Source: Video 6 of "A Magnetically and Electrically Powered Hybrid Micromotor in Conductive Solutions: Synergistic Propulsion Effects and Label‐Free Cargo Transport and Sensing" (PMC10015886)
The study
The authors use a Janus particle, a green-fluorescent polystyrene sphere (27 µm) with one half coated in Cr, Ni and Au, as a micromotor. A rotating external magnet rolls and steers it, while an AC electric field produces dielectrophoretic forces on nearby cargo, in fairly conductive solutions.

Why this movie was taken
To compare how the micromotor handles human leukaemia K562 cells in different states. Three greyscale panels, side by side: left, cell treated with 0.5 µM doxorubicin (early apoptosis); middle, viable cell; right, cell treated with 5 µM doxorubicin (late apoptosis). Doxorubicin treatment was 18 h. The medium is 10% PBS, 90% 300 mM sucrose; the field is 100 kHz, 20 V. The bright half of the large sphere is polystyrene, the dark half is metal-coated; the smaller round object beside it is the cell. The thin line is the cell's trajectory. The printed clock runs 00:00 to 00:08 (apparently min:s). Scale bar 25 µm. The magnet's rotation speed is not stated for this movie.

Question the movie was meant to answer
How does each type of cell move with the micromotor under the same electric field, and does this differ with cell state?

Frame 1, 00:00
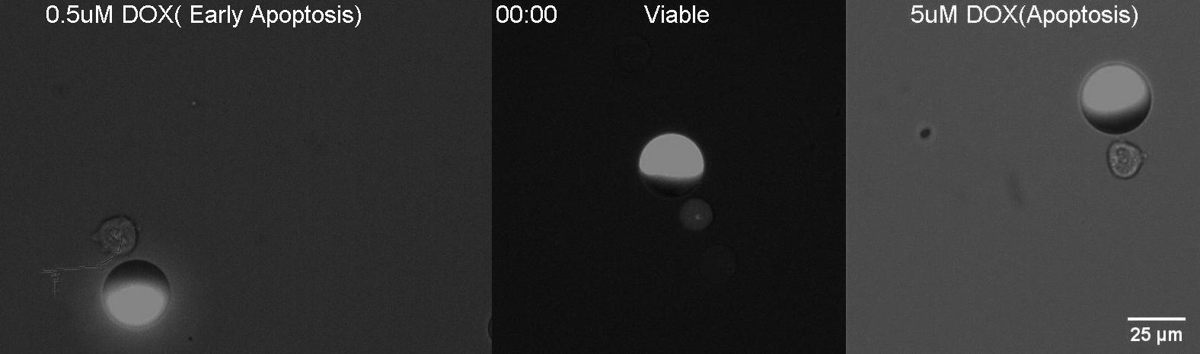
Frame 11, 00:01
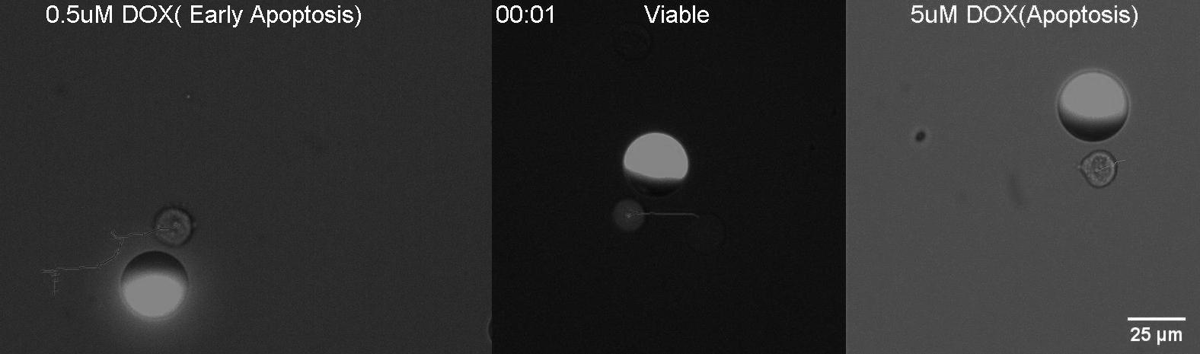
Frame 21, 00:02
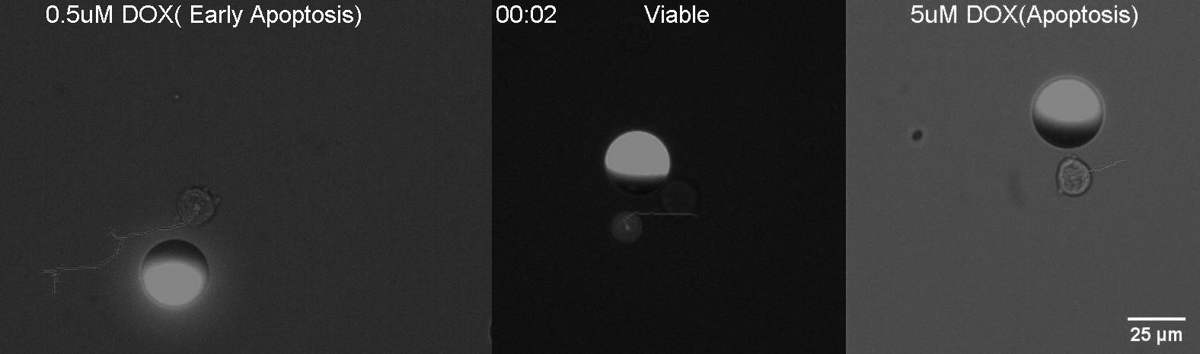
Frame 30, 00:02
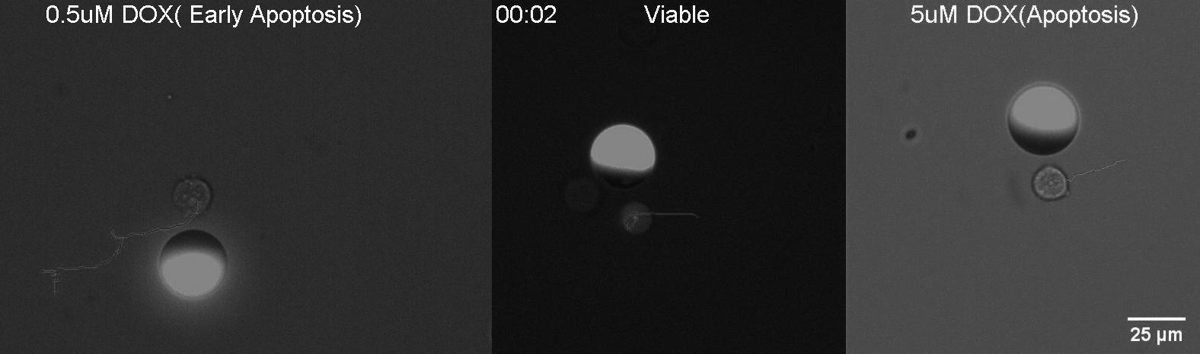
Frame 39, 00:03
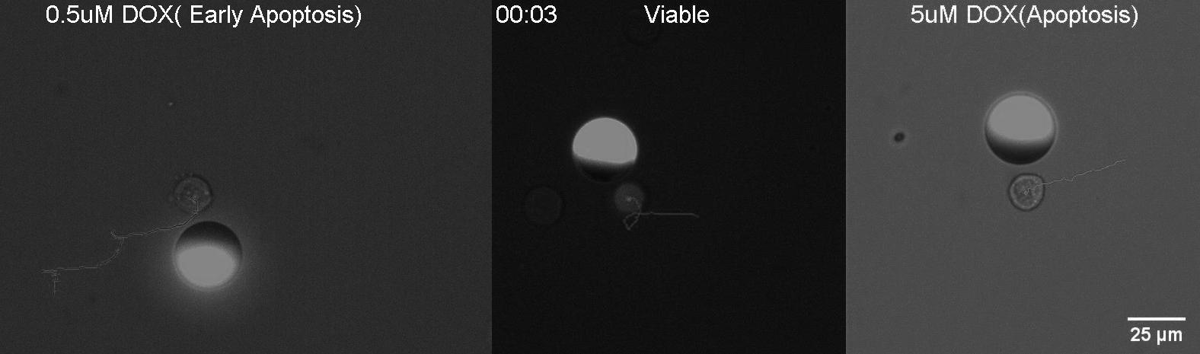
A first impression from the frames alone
The viable cell is carried sideways after a motor that steers away from it, while both drug-treated cells have motors steering toward them. Frames: over the clip the viable motor shifts about 17 µm sideways, away from the cell. The labelled cell shifts about 16-17 µm the same way, so it is not left behind. The inward steps come in its trailing phases (about frames 28-39 and 62-71) and exceed the outward drifts while it leads (about 10-19 and 46-53). In the other two panels the motor's sideways motion (roughly 30-40 µm) is toward the cell, so a push from displaced fluid could carry those cells. The viable cell is therefore the only labelled one whose sideways transport needs a net inward pull, averaged over a cycle. Inference: this is the best hint in the movie of a net attraction. It could be positive dielectrophoresis, expected when an intact membrane encloses a conducting interior, or inward recirculating flow. The notes mention steering toward the treated cells but not this mismatch in geometry, which also confounds the comparison of cell states.

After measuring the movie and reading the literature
Spinning motor's flow may tow the viable cell
One healthy leukaemia cell really does follow a rolling microscopic motor that veers away from it, looping in and out as it goes, but one of two cells checked without an electric field also followed a motor for a while, so the following alone does not prove an electrical attraction.

The decisive test, a viable cell with the field off and the motor steered away, is in none of the movies opened. What follows rests on one viable cell, one bystander and two field-off cells, which disagree.

The measurement holds. In the viable panel the motor shifts 17.7 µm sideways, away from the cell on its metal side, mostly after frame 18, and the cell shifts 16.6 µm after it. In both drug-treated panels the motor moves toward the cell, by 35 and 40 µm. Correcting for the small tilt of the metal boundary does not remove the contrast. A fixed speck rules out stage drift; a second speck creeps up to 7 µm the same way, so a slow regional flow may contribute.

Seen from the motor, the cell completes an almost closed loop twice: it moves forward close in at about 40 µm/s, when the motor makes about 7.5; drifts outward while ahead; falls back far out; and comes inward while behind. A second cell, in the same field, is drawn in by 29 µm from three motor radii away while the motor barely moves sideways, shoots across, then is expelled. I infer that flow from the spinning motor drives these steps.

Does the average still need attraction? In Video 5, with no field and a tumbling motor, one necrotic cell stays beside the motor for about 28 s through reversals. In two stretches chosen by eye, the motor drifts 14 and 10 µm away and the cell follows by 12 and 8 µm. Against this: it is finally dropped, debris lies near it, its scale is approximate, and in Video 8 the other field-off cell is not carried, though it may be stuck. The labelled viable cell is kept while its neighbour is lost, which favours some extra hold.

The proposed sign of attraction is contradicted. The authors measured viable K562 cells in this medium at 100 kHz as negative dielectrophoresis, and place the negative trap at the metal pole, where the cell sits. They already explain the spiral as weak negative trapping against rolling and mark the off-centre cell in Figure 6E.

My reading: circulating flow plus a weak negative-dielectrophoretic hold. Not found in the paper: steering direction differs between these three clips, which confounds a one-cell-each comparison. Looping hydrodynamic towing is known for rolling platelets, so this is at most a new case of a known kind.

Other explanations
1. Positive dielectrophoresis of an intact cell (the first reader's suggestion): about 3%. Against: the paper measures viable K562 as nDEP at 100 kHz in this medium, and pDEP cargo should sit at the polystyrene pole or metal edges. For: the group's earlier low-conductivity work had intact K562 pDEP.
2. Pure hydrodynamic towing, no electrical hold: about 22%. For: 1 field-off necrotic cell in Video 5, and the second cell's sweep. Against: 1 field-off cell in Video 8 not carried; Video 5 cell lost in the end; second cell not kept; authors report field-dependent trapping; two viable loops return to the same offset.
3. Slow regional flow shared with distant objects: about 3% as the main cause. One speck is fixed, another creeps up to 7 µm against the cell's 16.6 µm.
4. Adhesion or tether: about 1-2% in the viable panel, where separation cycles by 7 µm. In Video 5, debris beside the cell makes an intermittent tether harder to exclude.
5. Tracking or display artefact: about 1%. Overlays and the burnt-in line agree with the track.

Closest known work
PMC13430672 (opened, passages; Nano Lett 2026), nearest in mechanism: rolling magnetic platelets make microvortices that trap and tow 3.3 µm beads on cycloidal paths with periodic approach and retreat. Same: looping towed cargo with no electric force. Differs: platelet and bead. Left as new: a 27 µm Janus sphere and a leukaemia cell, and the confound for reading cell state.
PMC10015886 (source, opened): same clips; spiral = weak nDEP; no analysis found of steering direction or field-off following.
PMC5823901 (opened, passages): Janus particle as mobile electrode with pDEP/nDEP loading; no magnetic rolling.
PMC10290129 (opened, passages): forces on surface microrollers up to 50 µm; no cargo orbit found.
PMC9586970 (not opened, abstract start only): rotational flows of surface rollers in confinement.
Five searches, openly licensed papers only.

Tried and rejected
Interface tilt as the source of the sideways contrast: rejected. Stage drift: rejected. Cell area or brightness as a height proxy: inconclusive, weak and not independent of glare. First automatic track of the second cell locked onto the burnt-in line after about frame 25; replaced by a hand-seeded track. Drift tracking of the top-edge cell failed. Early-apoptotic centroids are contaminated by the trajectory line, so no inward/outward budget is claimed there. Video 5 positions at frames 1209, 1345 and 1385 are uncertain.

